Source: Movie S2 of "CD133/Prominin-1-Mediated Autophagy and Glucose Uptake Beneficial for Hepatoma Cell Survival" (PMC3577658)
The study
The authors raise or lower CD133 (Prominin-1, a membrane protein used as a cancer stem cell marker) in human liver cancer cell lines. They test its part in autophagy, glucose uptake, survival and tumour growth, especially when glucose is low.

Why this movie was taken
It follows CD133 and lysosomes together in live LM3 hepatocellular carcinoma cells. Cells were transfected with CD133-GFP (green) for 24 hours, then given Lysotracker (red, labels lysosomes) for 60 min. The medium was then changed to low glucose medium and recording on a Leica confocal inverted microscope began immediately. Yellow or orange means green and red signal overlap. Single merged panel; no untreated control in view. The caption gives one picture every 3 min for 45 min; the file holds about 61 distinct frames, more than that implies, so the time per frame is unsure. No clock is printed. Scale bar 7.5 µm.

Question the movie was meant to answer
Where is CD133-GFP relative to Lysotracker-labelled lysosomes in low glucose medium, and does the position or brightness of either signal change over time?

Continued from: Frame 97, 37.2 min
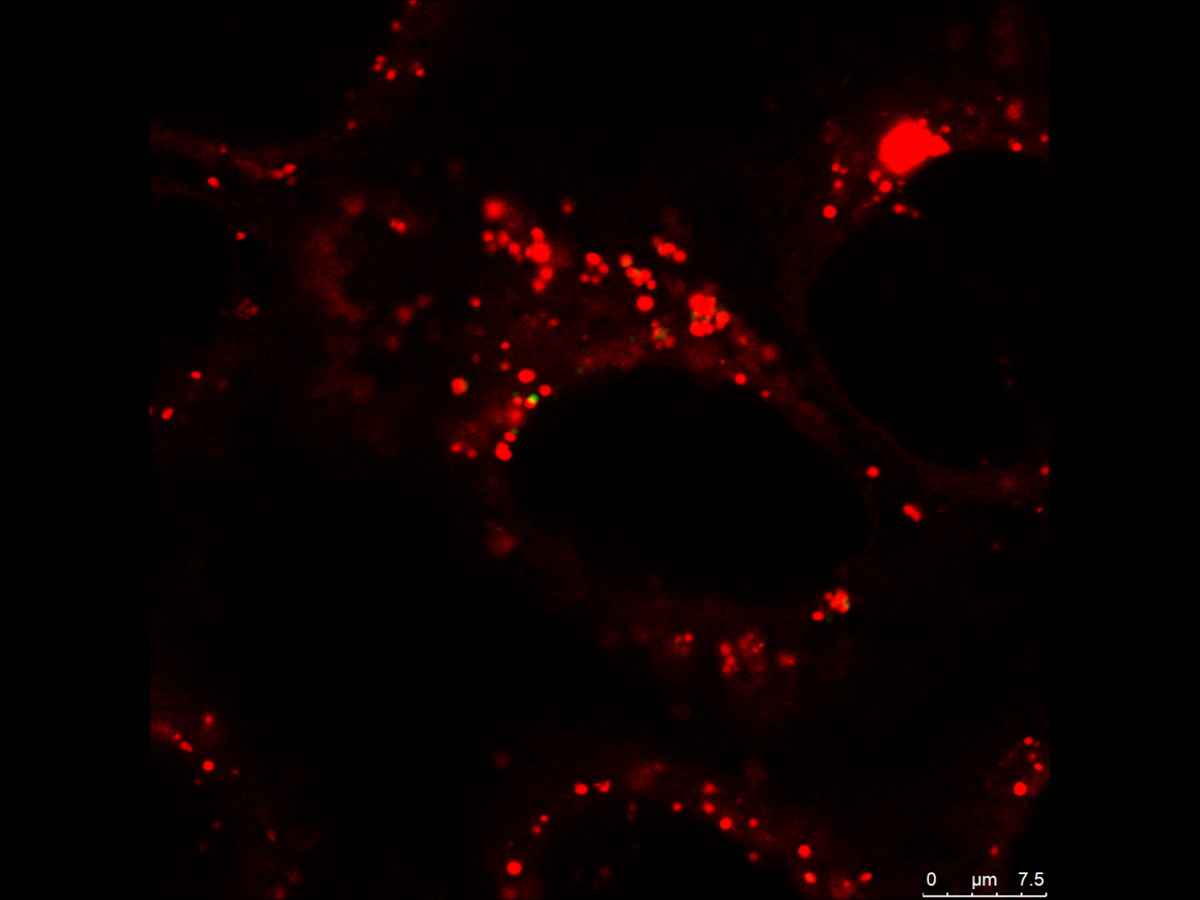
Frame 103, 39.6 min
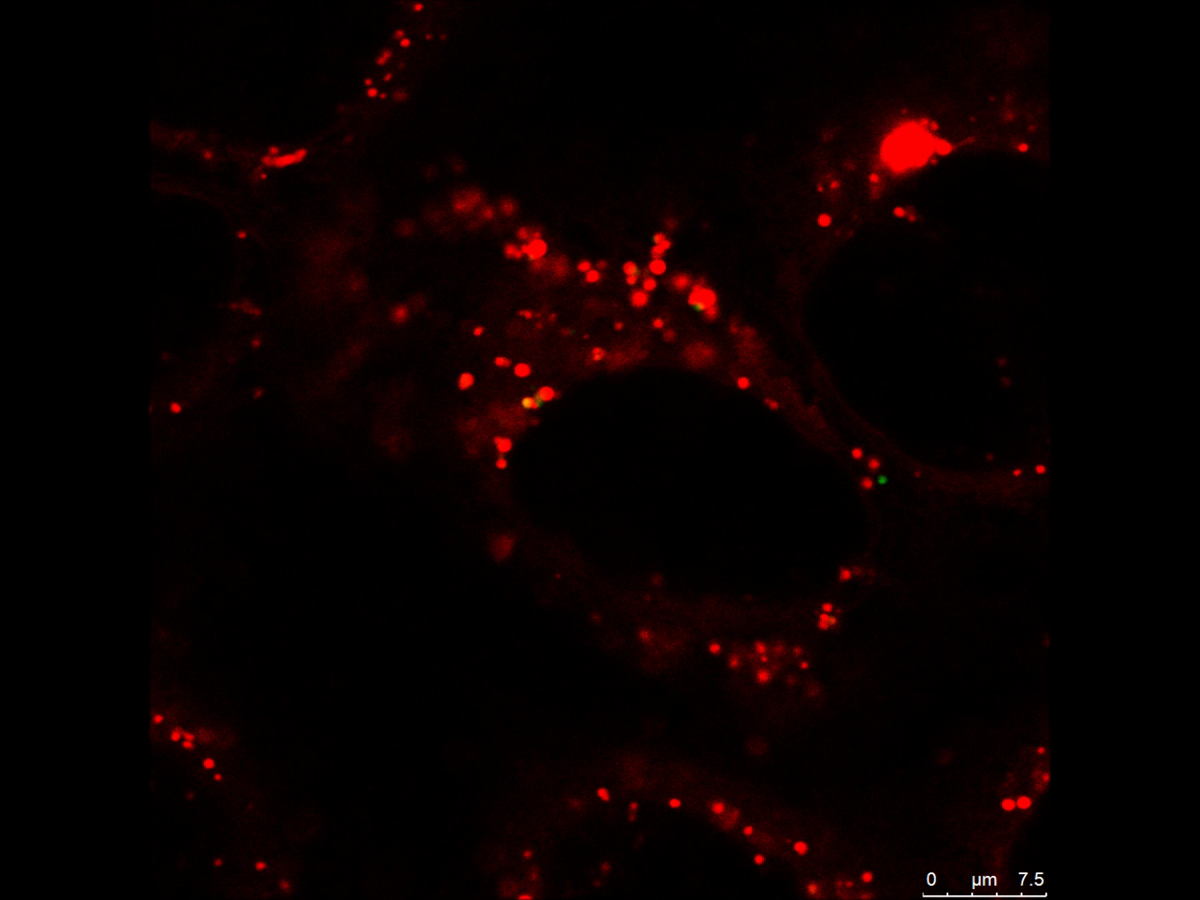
The LM3 cell continues to exchange CD133-lysosome contacts while little CD133-GFP remains visible, and low glucose still shows no clear net delivery. At the nuclear edge, the CD133-dominated vesicle has given way to a bright double-positive punctum, with a little CD133 bridging it to the next lysosome. Fusion or acidification could explain this, but this site has already alternated between overlap and separation, so docking remains as likely.

The mixed group between arc and nucleus has lost its CD133 and left only a few small lysosomes, so I was wrong to call it a longer-lived contact. The cluster at the arc's end beside the neighbour has tightened, with only a trace of CD133 at its edge.

Between the nucleus and the neighbouring cell, a CD133-only vesicle has appeared about 1 µm from a newly gathered lysosome trio, through transport or entry into focus. Some CD133 carriers therefore remain non-acidic. Lysosomes in the outer arc have blurred, so depth changes still confound the apparent CD133 loss.

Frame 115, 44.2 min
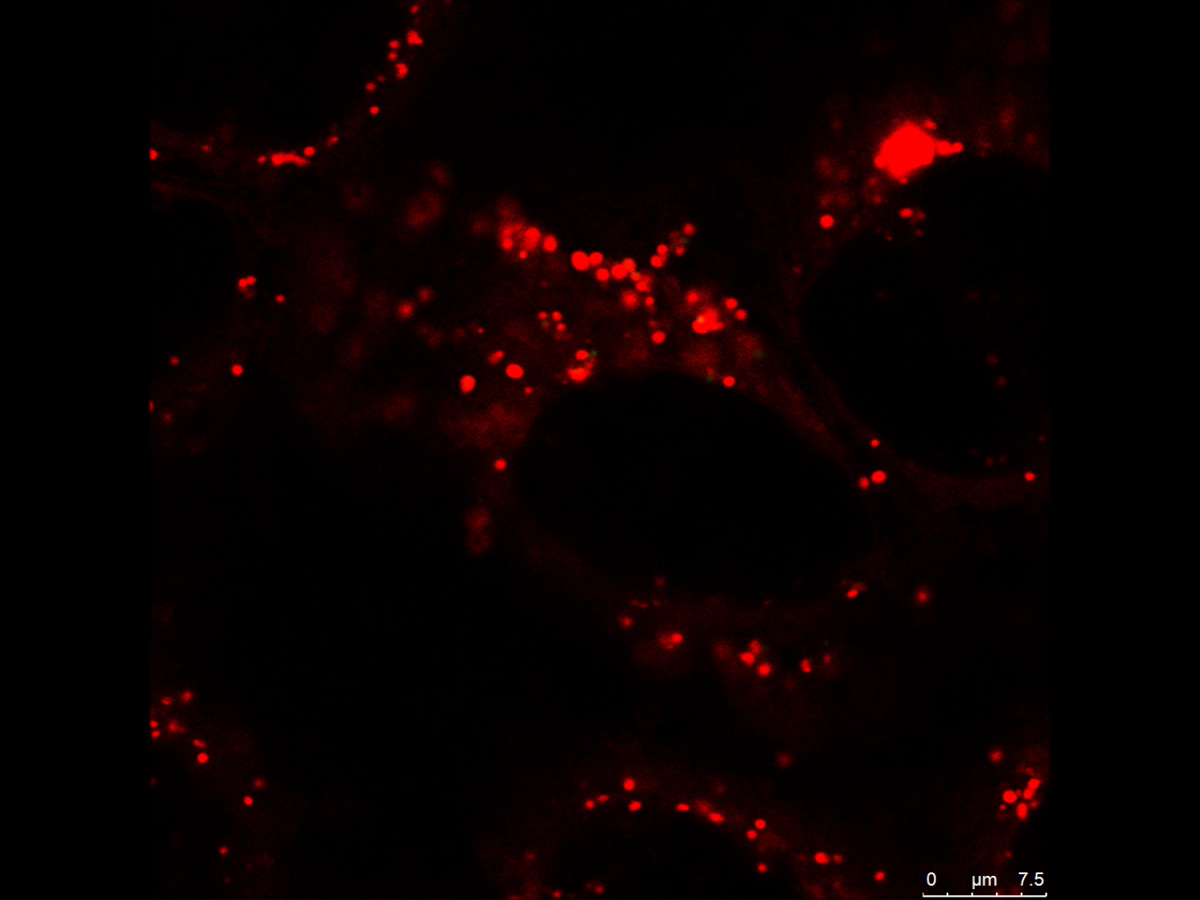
The LM3 cell has lost almost all its remaining visible CD133-GFP, now only a percent or so of the starting signal, while lysosomes near the nucleus stay strongly acidic. This decline, under way since the first minutes, is the clearest lasting change of the movie. At the nuclear edge, the bright double-positive punctum and the CD133 bridging it to the next lysosome have vanished. The CD133-only vesicle near the neighbouring cell has also gone, without a visible fusion, though lysosomes have regathered there. At the arc's end beside the neighbour, the edge trace of CD133 has become a small double-positive spot within a lysosome mass, and faint CD133 touches a new lysosome group at the upper nuclear edge.

Delivery to lysosomes, with GFP quenched by acid or degraded, would fit this. Focal drift explains part of the loss, because the outer arc has blurred and few of its lysosomes remain visible. It cannot explain the whole: near the nucleus Lysotracker has not fallen overall since the start, yet CD133-GFP there is about a ninth of what it was. Photobleaching could still dim CD133-GFP. Without a normal-glucose control, the loss cannot be credited to low glucose.

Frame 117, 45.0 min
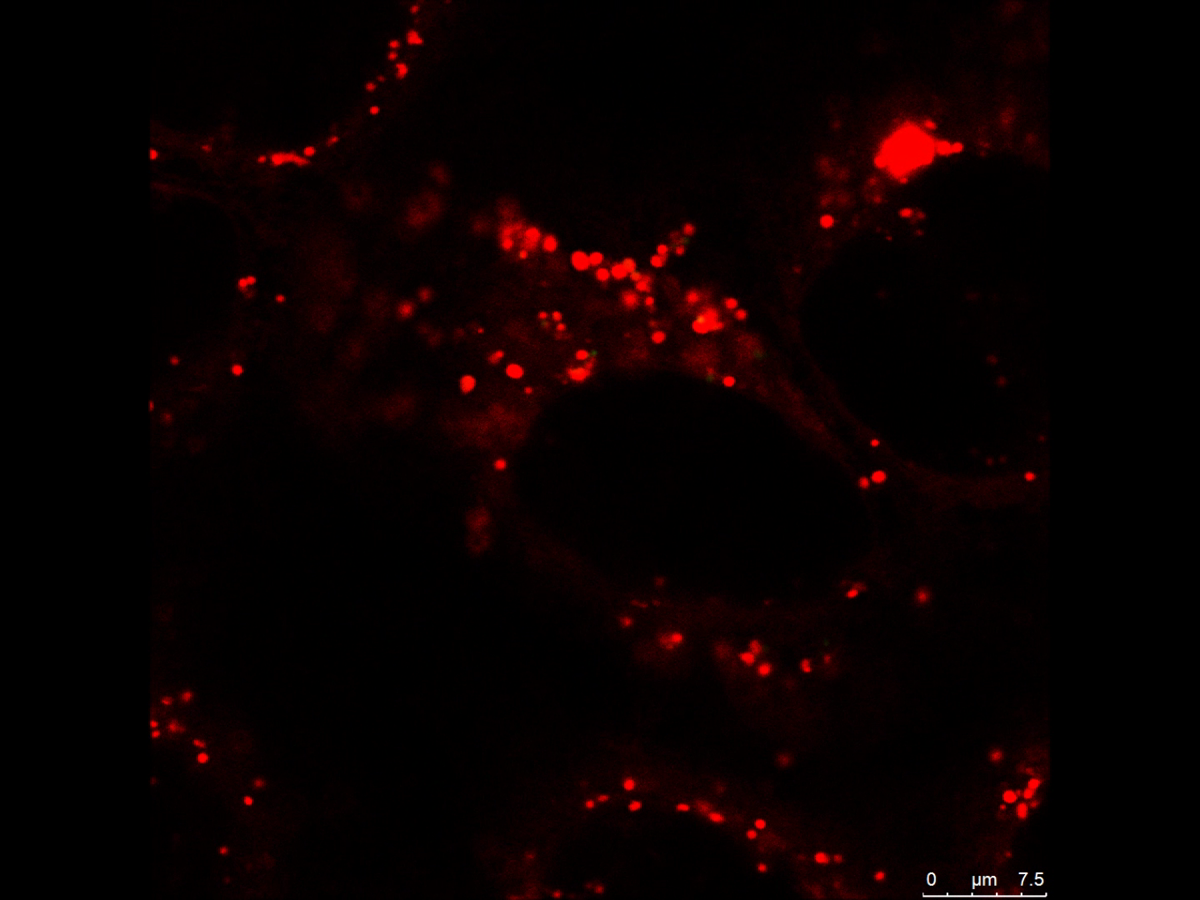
The LM3 cell shows no change over this last interval. Every lysosome, even the small motile ones that shifted in earlier steps, keeps its exact place and brightness in all the cells, because the last recorded picture is simply held to the end. This is not evidence that transport stopped or that CD133-lysosome contacts became stable.

The end state therefore stands as described: strongly acidic lysosomes near the nucleus, few in focus in the outer arc, one small double-positive spot in the mass at the arc's end beside the neighbour, and only faint CD133 beside lysosomes at the upper nuclear edge. Across the movie, CD133 vesicles met and left lysosomes repeatedly, and visible CD133-GFP ended far lower while Lysotracker stayed strong near the nucleus. Lysosomal delivery with acid quenching or degradation of GFP is a plausible cause, but photobleaching and vesicles at other depths remain possible contributors. Linking the loss to low glucose would need a normal-glucose control, and showing degradation would need blocked lysosomal proteases or an acid-resistant tag.

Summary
LM3 cells carry CD133 in membrane vesicles that motors probably move among acidic late endosomes and lysosomes, where the protein may dock, fuse or be recycled. At 0 min the transfected cell held abundant CD133-GFP in an arc beside the nucleus, about two thirds overlapping Lysotracker and the rest alone or abutting lysosomes. Throughout, contacts formed and broke between recorded steps. At 20.9 min a double-positive cluster brightened at the arc's end beside a neighbouring cell. It loosened by 27.9 min and regathered by 32.6 min, so crowding can explain much of the overlap.

The main change is a steady fall in visible CD133-GFP from the first steps: about half the start at 9.3 min, a third at 11.6 min, a sixth at 20.9 min, about 5% at 32.6 min and 1% at 44.2 min. Lysosomes near the nucleus stayed strongly acidic; those in the outer arc blurred or left view. Delivery followed by acid quenching or degradation is plausible, with bleaching and focal drift contributing. The file holds 20 distinct pictures, each repeated six times, so the last interval is a repeat. At the caption's 3 min spacing they would span 57 min, so all times may be about a fifth too short.

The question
The movie answers partly. CD133-GFP lies partly within, often beside, and initially also apart from Lysotracker-positive compartments. Its position changes continually. The overlapping share of the remaining CD133 rose only modestly, from about 0.65–0.75 early to 0.8–0.9 at 20.9–27.9 min, and then varied as little CD133 was left. Separate vesicles still appeared at 39.6 min. Total overlap fell, because double-positive puncta also became rarer.

CD133-GFP brightness fell about a hundredfold. Lysotracker fell by about a third across the field, mostly where lysosomes blurred or left view, and not near the nucleus; many lysosomes saturate the display, so moderate dimming would be hidden. Single optical sections cannot separate fusion from docking or stacking, and without normal-glucose medium the change cannot be credited to low glucose.

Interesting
1. Two nearly stationary lysosomes at opposite nuclear edges lose CD133-GFP in place. One falls to about a fiftieth between 7.0 and 23.3 min while keeping most of its Lysotracker. The other falls to about an eighth between 2.3 and 18.6 min with Lysotracker unchanged. Two double-positive puncta in the arc keep about two thirds of theirs from 11.6 to 25.6 min. Such unequal fading argues against bleaching alone. EGFP dims in acid more readily than mRFP (pKa 5.9 and 4.5; PMC4207750). In the paper's companion movie, Cherry-tagged CD133 puncta persist in low glucose at about 70% of their initial signal, though cell and settings differ. If GFP sits on CD133's cytoplasmic tail, quenching would need inward budding or engulfment. Confidence is moderate; bafilomycin or a tandem tag would test this.

2. Faint CD133 without Lysotracker also disappears, but unevenly. Strands below the nucleus are almost gone by 11.6 min, whereas a patch outside the arc holds much of its brightness to about 18.6 min and is nearly gone by 23.3 min. Acid quenching in place cannot explain the strands, and the persistent patch argues against uniform bleaching. Internalisation or focal drift is likely. Surface antibody uptake with Z-stacks would help.

3. Peripheral lysosomes fall from about 80 in focus to about 12 without a matching rise near the nucleus, and neighbouring cells also lose visible lysosomes. This looks more like a depth change than inward transport, although serum or amino-acid starvation does draw lysosomes inward in other cells (PMC8938454). Confidence that inward gathering occurred is low; Z-stacks in normal and low glucose would decide.

4. A neighbour without visible CD133-GFP keeps an acidic body about 3 µm wide throughout, with smaller lysosomes against it. It could be a swollen autolysosome, a phagocytosed remnant or a tight cluster. Its persistence is certain, its identity is not. LAMP1 and LC3 labelling with correlative electron microscopy would identify it.

